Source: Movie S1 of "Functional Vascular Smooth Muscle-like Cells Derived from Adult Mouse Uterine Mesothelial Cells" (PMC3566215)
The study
The authors detach the outermost (mesothelial) cells of adult mouse uterine cords with trypsin, culture them in a modified smooth muscle differentiation medium (serum, EGF, hydrocortisone), and test which markers and functional properties the cells have.

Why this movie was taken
It is one of a series in which cultures are exposed to different vasoactive agonists; here 50 nM endothelin-1. Cells cultured for 15 days in the medium were aggregated into spheroids (average 200–300 µm), pooled in the centre of a well and left 24 h to spread partially into a multilayered culture. Single panel, phase contrast, no fluorescent marker, working area at about 37°C. By the methods, one image every 20 s for 20 min, with agonist added after 5 min of recording; whether the printed clock (0 to 20 min) follows this exactly, and whether the addition is marked, is not certain. Scale bar 200 µm.

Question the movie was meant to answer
Does the multilayered culture change in shape or size during the recording with endothelin-1, and if so when, where and how much?

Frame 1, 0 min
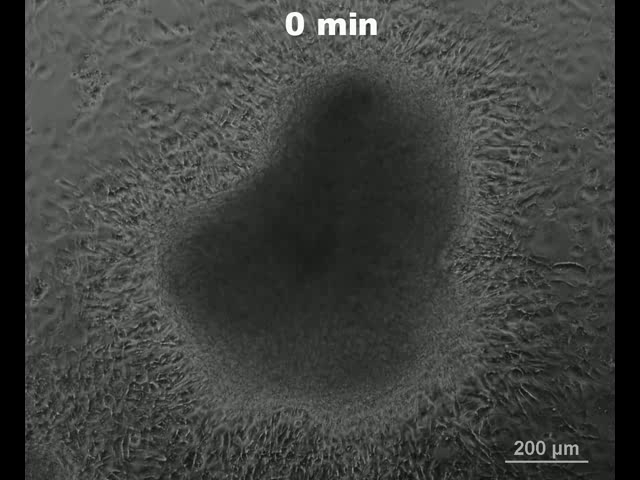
Mesothelial cells from the surface of the uterus have been pushed toward a smooth-muscle-like state here, and the experiment asks whether their multilayered tissue can shorten when told to. In smooth muscle, endothelin-1 binds ETA or ETB receptors. Gq signalling then raises calcium and activates myosin light-chain kinase, while RhoA/ROCK restrains the myosin phosphatase, so actomyosin tension rises within seconds to minutes. If these cells have the receptors and the contractile machinery and are mechanically coupled, the whole mass should pull inward. Cells lacking any of these should leave its outline unchanged.

At 0 min, which by the methods falls before the agonist, the pooled spheroids have joined into one continuous tissue. Its dense body spans roughly 700–800 µm, far more than a single 200–300 µm spheroid, and the concave flank between two lobes is probably a remnant of incomplete fusion. The core blocks light because many cell layers are stacked there; it thins through a graded margin into elongated cells oriented radially outward, which have migrated onto the dish and probably anchor the mass. Flatter, sparser cells lie beyond. A single frame cannot reveal resting tension, so this outline and the radial fringe serve as the baseline for any contraction.

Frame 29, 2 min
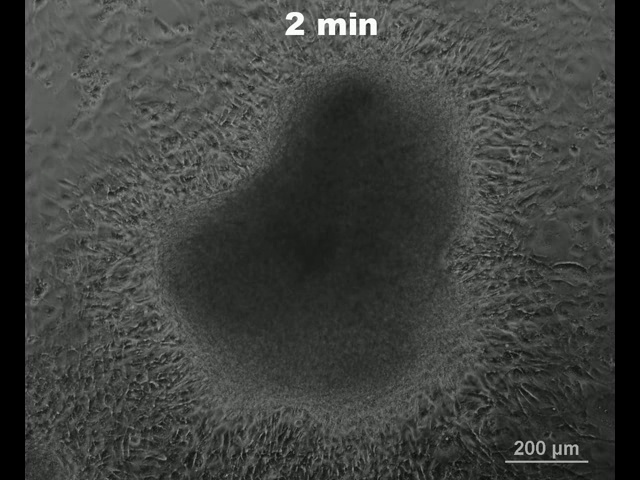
The tissue holds its shape through these first two minutes. Both lobes, the concave flank between them and the radially oriented cells of the fringe keep their positions, so the dense mass has neither pulled inward nor spread measurably. By the methods this is still before endothelin-1, and it gives a steady baseline: the culture shows no spontaneous rhythmic shortening of the kind seen in phasic smooth muscle such as myometrium, at least over this short window. Spreading by migration is probably too slow to register in two minutes.

A constant outline does not mean the cells are slack. Resting actomyosin tension is probably balanced by cell-cell junctions and by the fringe cells' adhesions to the dish, and a rise in myosin activity would have to overcome that balance to move the margin. The finer grain now visible in the core comes from image compression easing, not from thinning of the cell layers.

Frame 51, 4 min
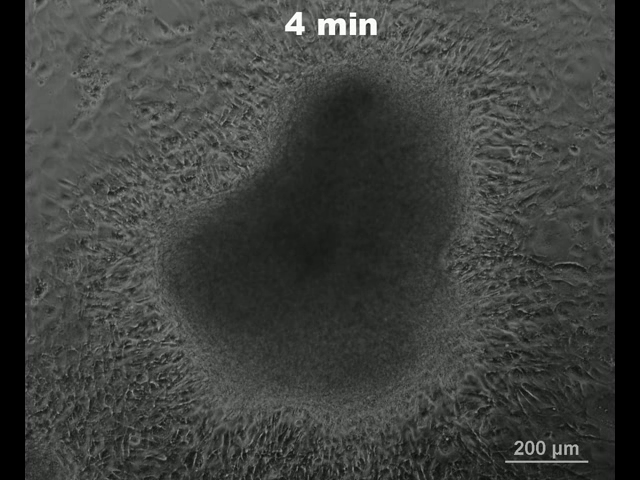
The tissue is still mechanically at rest at 4 min: both lobes, the concave flank and the radial fringe cells keep their places throughout the interval, with no brief shortening and recovery in between. Any change in actomyosin tension has been too small, or too well resisted by junctions and adhesions to the dish, to move the margin by more than a few micrometres.

The longer baseline strengthens the earlier reading that these cells do not contract rhythmically on their own. Mouse myometrium often contracts every minute or few, so four quiet minutes would probably have caught a similar coordinated rhythm, though not a slower one or unsynchronised twitches in single cells. There is also no slow drift from migration or warming. If endothelin-1 goes in at about 5 min, as the methods say, a later inward movement would stand out clearly, although the mechanical effect of adding fluid would still have to be considered.

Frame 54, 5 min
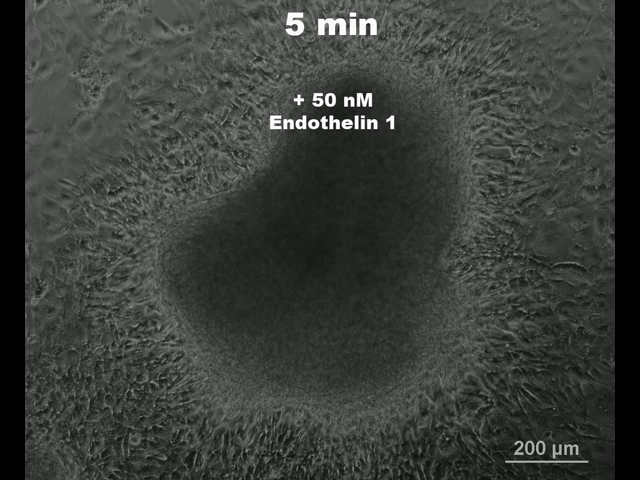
Endothelin-1 now reaches the culture: the printed label places the 50 nM addition at 5 min, matching the methods, but the tissue has not yet responded visibly. The visible parts of both lobes, the concave flank and the neighbouring fringe cells hold their 4 min positions, so the resting baseline extends right up to the agonist. The tissue also shows no jolt or shift at this point, though a disturbance from the added fluid could still follow.

This lack of movement says little yet about whether the cells can respond. In other systems endothelin receptors bind the peptide at around nanomolar concentrations, so 50 nM should be near saturating once mixed. The peptide must still mix through the medium and diffuse between stacked cells, probably reaching surface and fringe cells within seconds but the deep core only after a minute or more. Calcium release and myosin phosphorylation could already be starting, but phase contrast would not show them until tension moves the margin.

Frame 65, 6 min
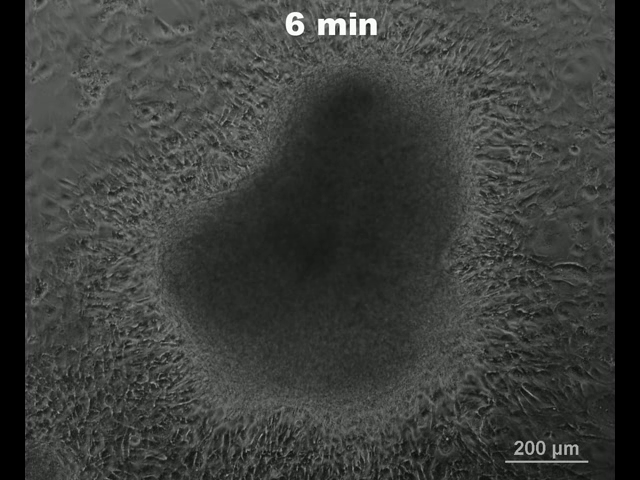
The tissue is still close to rest in the first minute after endothelin-1, but the first sign of movement may be appearing beside the broad lower lobe. On the side of that lobe facing away from the main flank, the elongated cells just outside the dense margin have crept inward by about 1 µm, slightly more than the earlier wobble there. Around the upper tip, the concave flank and the rest of the fringe, any shift is still within that wobble. The upper lobe looks different mainly because the label no longer covers it, and its dark tip probably marks a thick stack of cells.

The added fluid has caused no visible jolt or drift of the culture, so a growing inward pull would be harder to blame on handling. A start in the spread cells would make sense, because the peptide reaches thin, exposed layers before the deep core. Even there, calcium release and myosin phosphorylation must first take up slack between cells and strain their adhesions. One micrometre is too little to call contraction, and missing receptors or weak coupling elsewhere would look the same so far.

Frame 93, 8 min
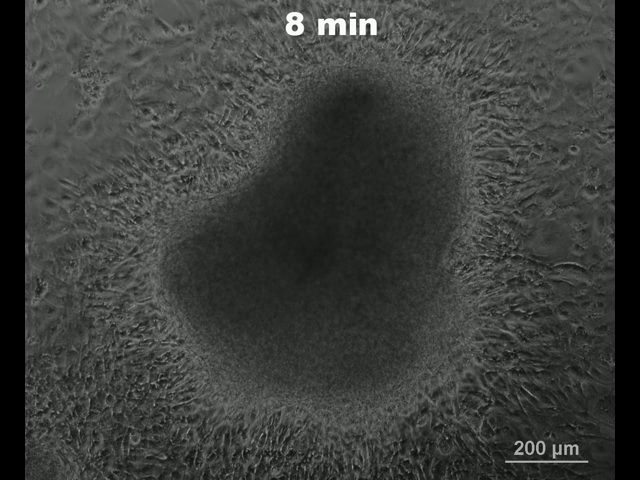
The culture is now contracting, and the cells that move are those spread around the dense mass. Between 6 and nearly 9 min the inner fringe is drawn toward the mass on every side. It goes fastest beside the free side of the lower lobe, where cells travel about 5 µm at up to 2 µm per minute. Elsewhere, including outside the upper tip and the concave flank, the shift is about 2–3 µm. The dense margin itself has retreated by only about 2–3 µm at the tip and the free side. Cells several hundred micrometres out stay put, so stage drift does not explain the convergence.

A start one to two minutes after the agonist and a smooth rise without twitches fit receptor-driven actomyosin tension. Smooth-muscle spheroids attached to collagen also contract to endothelin-1 (PMC9818396). Movement is greatest in the fringe and smaller at the dense margin, so the collar of spread and thinly layered cells between them is shortening. These cells probably pull themselves in against the bulky mass, although hidden upper layers of the mass could also be reeling them in. Texture inside the margin moves slightly outward, by 1–2 µm, which could be bulging or a small change in height.

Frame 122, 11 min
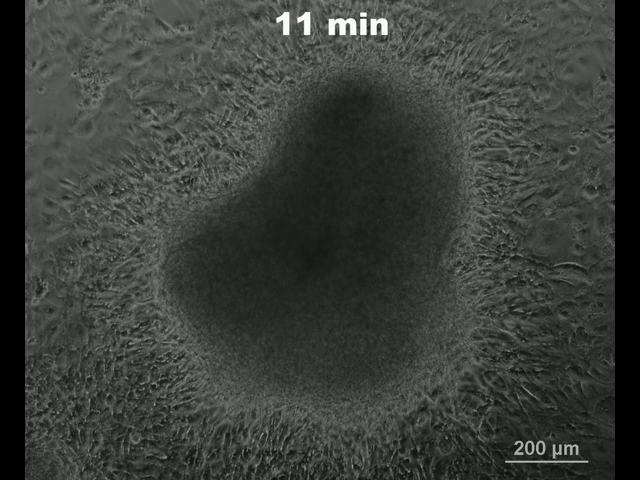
The contraction continues at a slower, steady pace from nearly 9 to 11 min. Fringe cells beside the free side of the lower lobe have now come in by about 10 µm in total. Those beside the lower lobe on the flank opposite the concavity have moved about 6 µm, and those outside the upper tip, its shoulder and the concave flank about 4–5 µm. The inward speed on the free side has fallen from about 2 to about 1.4 µm per minute, with no twitch or rebound. The dense margin follows only partly, by about 4 µm at the tip and 7 µm at the free side, and the distant cells remain anchored, so the overall footprint is almost unchanged.

A fast first phase followed by slower shortening resembles smooth muscle, where an early calcium rise gives way to tension maintained partly by RhoA/ROCK. In pulmonary artery smooth muscle endothelin-1 does activate Rho-kinase (PMC3005805), but the movie does not show that signal here. The same slowing would arise if stretched outer cells and their adhesions resisted more as the collar shortened. Coherent inward movement of recognisable cells, decreasing outward, is hard to explain by a change of focus.

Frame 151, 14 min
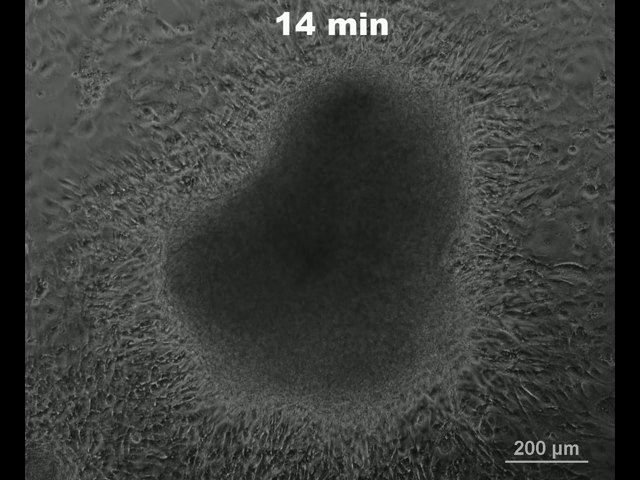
The tissue keeps shortening steadily six to nine minutes after endothelin-1. Fringe cells beside the free side of the lower lobe have come in by about 13 µm in total, still at about 1 µm per minute. The cells beside the lower lobe on the opposite flank are catching up at about 10 µm and now move slightly faster. Those outside the upper tip and the concave flank have reached 5–6 µm. The dense margin has retreated about 6 µm at the tip and 8 µm at the free side, and no twitch or relaxation interrupts the interval.

The whole perimeter therefore shares one sustained response but differs in strength. Movement is strongest beside the lower lobe and weakest along the concave flank and part of the lower margin. Denser spreading, better cell alignment, more contractile cells or weaker anchorage could each explain this, and the movie cannot separate them. Cells farther out follow by smaller distances. The fringe is thus shortened between its most mobile cells and the dense mass, and stretched between those cells and the anchored periphery, as expected if an actively contracting collar pulls on tissue outside it.

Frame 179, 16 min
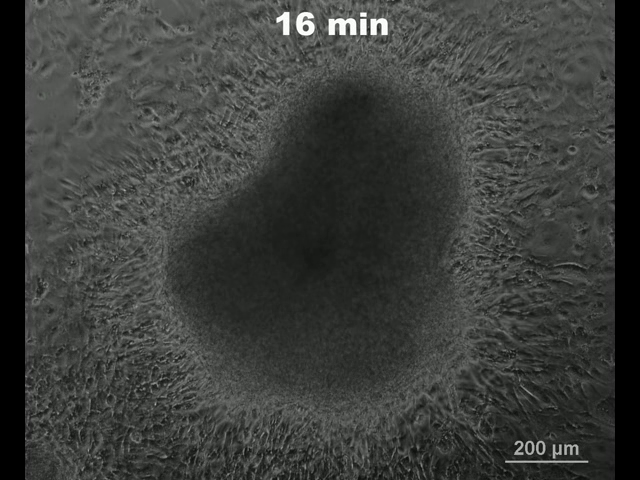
The contraction has not reached a plateau nine to eleven minutes after endothelin-1. Fringe cells beside the free side of the lower lobe have moved in by about 16 µm in total, and those beside the lower lobe on the opposite flank by about 14 µm. The cells outside the upper tip, its shoulder and the concave flank have reached about 8–9 µm. Speeds remain close to 1 µm per minute on the most active sides, with no relaxation and no second, stronger pull. The dense margin has retreated about 9–11 µm at the tip and the free side.

Continued shortening without rebound fits a maintained stimulus. In rat mesenteric arteries endothelin-1 binding and contraction are quasi-irreversible, with a half-time of relaxation above 20 min (PMC2879375), so early recovery would not be expected. Because cells are still moving inward, force is probably still exceeding the resistance of their attachments rather than merely balancing it. Cells sliding past one another could contribute to so slow a movement, and the images do not measure force.

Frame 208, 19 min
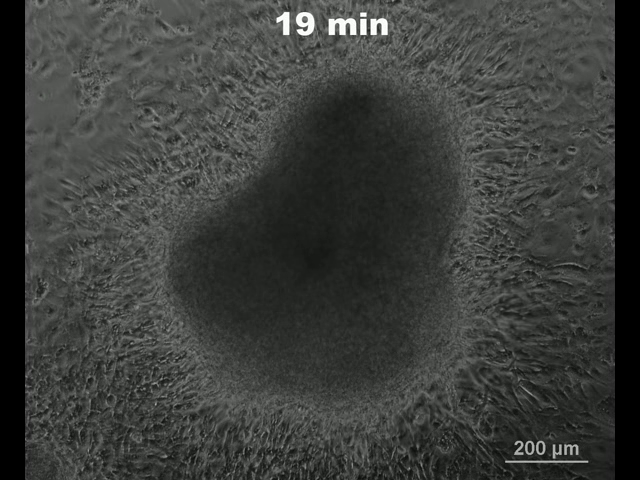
The tissue is still contracting eleven to fourteen minutes after endothelin-1. Beside the lower lobe, fringe cells have been drawn in by about 17–20 µm on the two most active sides. Those by the shoulder of the upper lobe have come in about 12 µm, and those outside the tip and the concave flank about 9 µm. They remain attached and recognisable but are being moved inward at roughly 1 µm per minute, with no step and no relaxation. The dense margin, retreated by about 10 µm at the tip and the free side, hardly changes over this interval.

Most of the shortening therefore lies in the collar between the dense margin and the most mobile fringe cells, where tissue has become roughly 7% shorter radially on average and about 15% on the free side. Beyond those cells the movement dies away over some 200 µm, so the outer cells hold and are stretched. A response that begins after the agonist, involves the whole perimeter and keeps its direction for over ten minutes is best explained by actomyosin contraction. This recording alone has no vehicle or myosin-inhibitor comparison.

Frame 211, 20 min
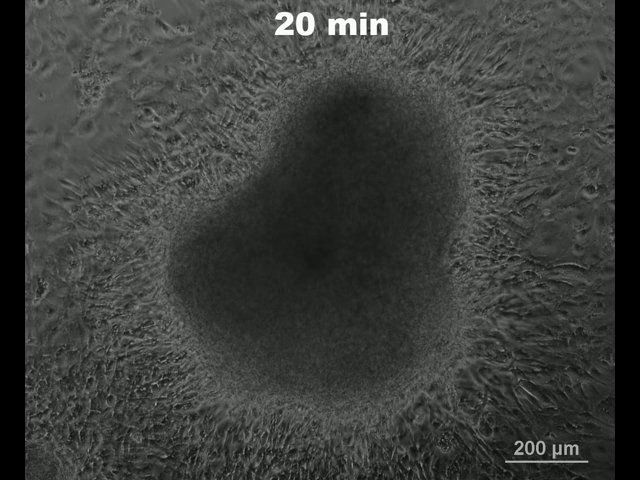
The tissue ends the recording, 15 minutes after endothelin-1, still shortening slowly. Over about the last minute the inner fringe has come in by nearly 1 µm on average, with the largest gains, up to about 2 µm, by the shoulder of the upper lobe on the flank opposite the concavity. Total inward travel now averages about 11 µm around the perimeter and about 17–20 µm beside the lower lobe. There is no re-expansion, and the fringe cells are neither detaching nor rounding up visibly.

The response is a slow, sustained contraction without phasic relaxation, at least up to this point. The dense mass has changed little in outline, while the spread and thinly layered cells around it have been gathered toward it and the distant cells have held. Whether the collar pulls itself in or upper layers of the mass pull it cannot be decided from one focal plane. Cutting or releasing the outer fringe would test how far anchorage limits shortening, and washout or a ROCK or myosin inhibitor would show whether active tension maintains it.

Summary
Mesothelial cells cultured toward a smooth-muscle-like state formed a fused, multilayered mass about 700–800 µm across, surrounded by radial cells spread on the dish. If they carry endothelin receptors, coupled actomyosin and cell-cell junctions, the agonist should raise tension through calcium and RhoA/ROCK and pull the tissue together. None of these molecules is visible here.

From 0 to 5 min the culture stayed within about 1 µm of its resting shape, with no spontaneous rhythm. Endothelin-1 was marked at 5 min. At about 6 min fringe cells began to creep inward beside the free side of the lower lobe, and by 7–8 min those around nearly the whole perimeter were converging on the mass. On the free side the speed was about 2 µm per minute at first, then about 1 µm per minute to the end, with neither plateau nor relaxation. The dense mass changed little and distant cells held, so the collar between them shortened. This fits a slow, sustained contraction.

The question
Yes. The outline and fringe are stable from 0 to 5 min, and inward movement is detectable from about 6 min and continues to 20 min. By the end, cells 80–220 µm outside the dense margin have moved in by about 11 µm on average. The figure is about 20 µm on the free side of the lower lobe, 17 µm beside the lower lobe on the opposite flank, and 9 µm outside the upper tip and concave flank. The dense margin retreats only about 10 µm at the tip and free side, near 1–2% of the tissue's length, and the outer footprint barely changes. In the paper's companion recording with both endothelin receptors blocked before the same addition, almost all tissue moved by less than 1.5 µm, so the response probably depends on receptor activation rather than on added fluid. That is one differently shaped culture, so replicates are still needed.

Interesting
1. Movement is largest in the spread fringe, not at the dense margin. The collar between them shortens by about 7% radially on average, about 15% on the free side, while tissue farther out is stretched. I am confident of the pattern but unsure whether the collar contracts itself or hidden upper layers reel it in. Traction-force microscopy with optical sectioning would separate these.

2. The response is uneven: the free side of the lower lobe starts first and moves most, the opposite side of that lobe catches up later, and the concave flank moves about half as far or less. Receptor level, cell alignment, peptide access or anchorage could explain this. I am confident of the difference, not of its cause. Calcium imaging with a map of adhesions would help.

3. In companion recordings, cultures with only ETB blocked still contracted strongly, up to about 18 µm, whereas one with only ETA blocked moved more slowly and less, up to about 7 µm. This suggests that ETA carries most of the response, with low to moderate confidence because each is a single culture of different shape. Repeating the blockers on matched cultures, with washout and a ROCK or myosin inhibitor, would test both receptor and motor.

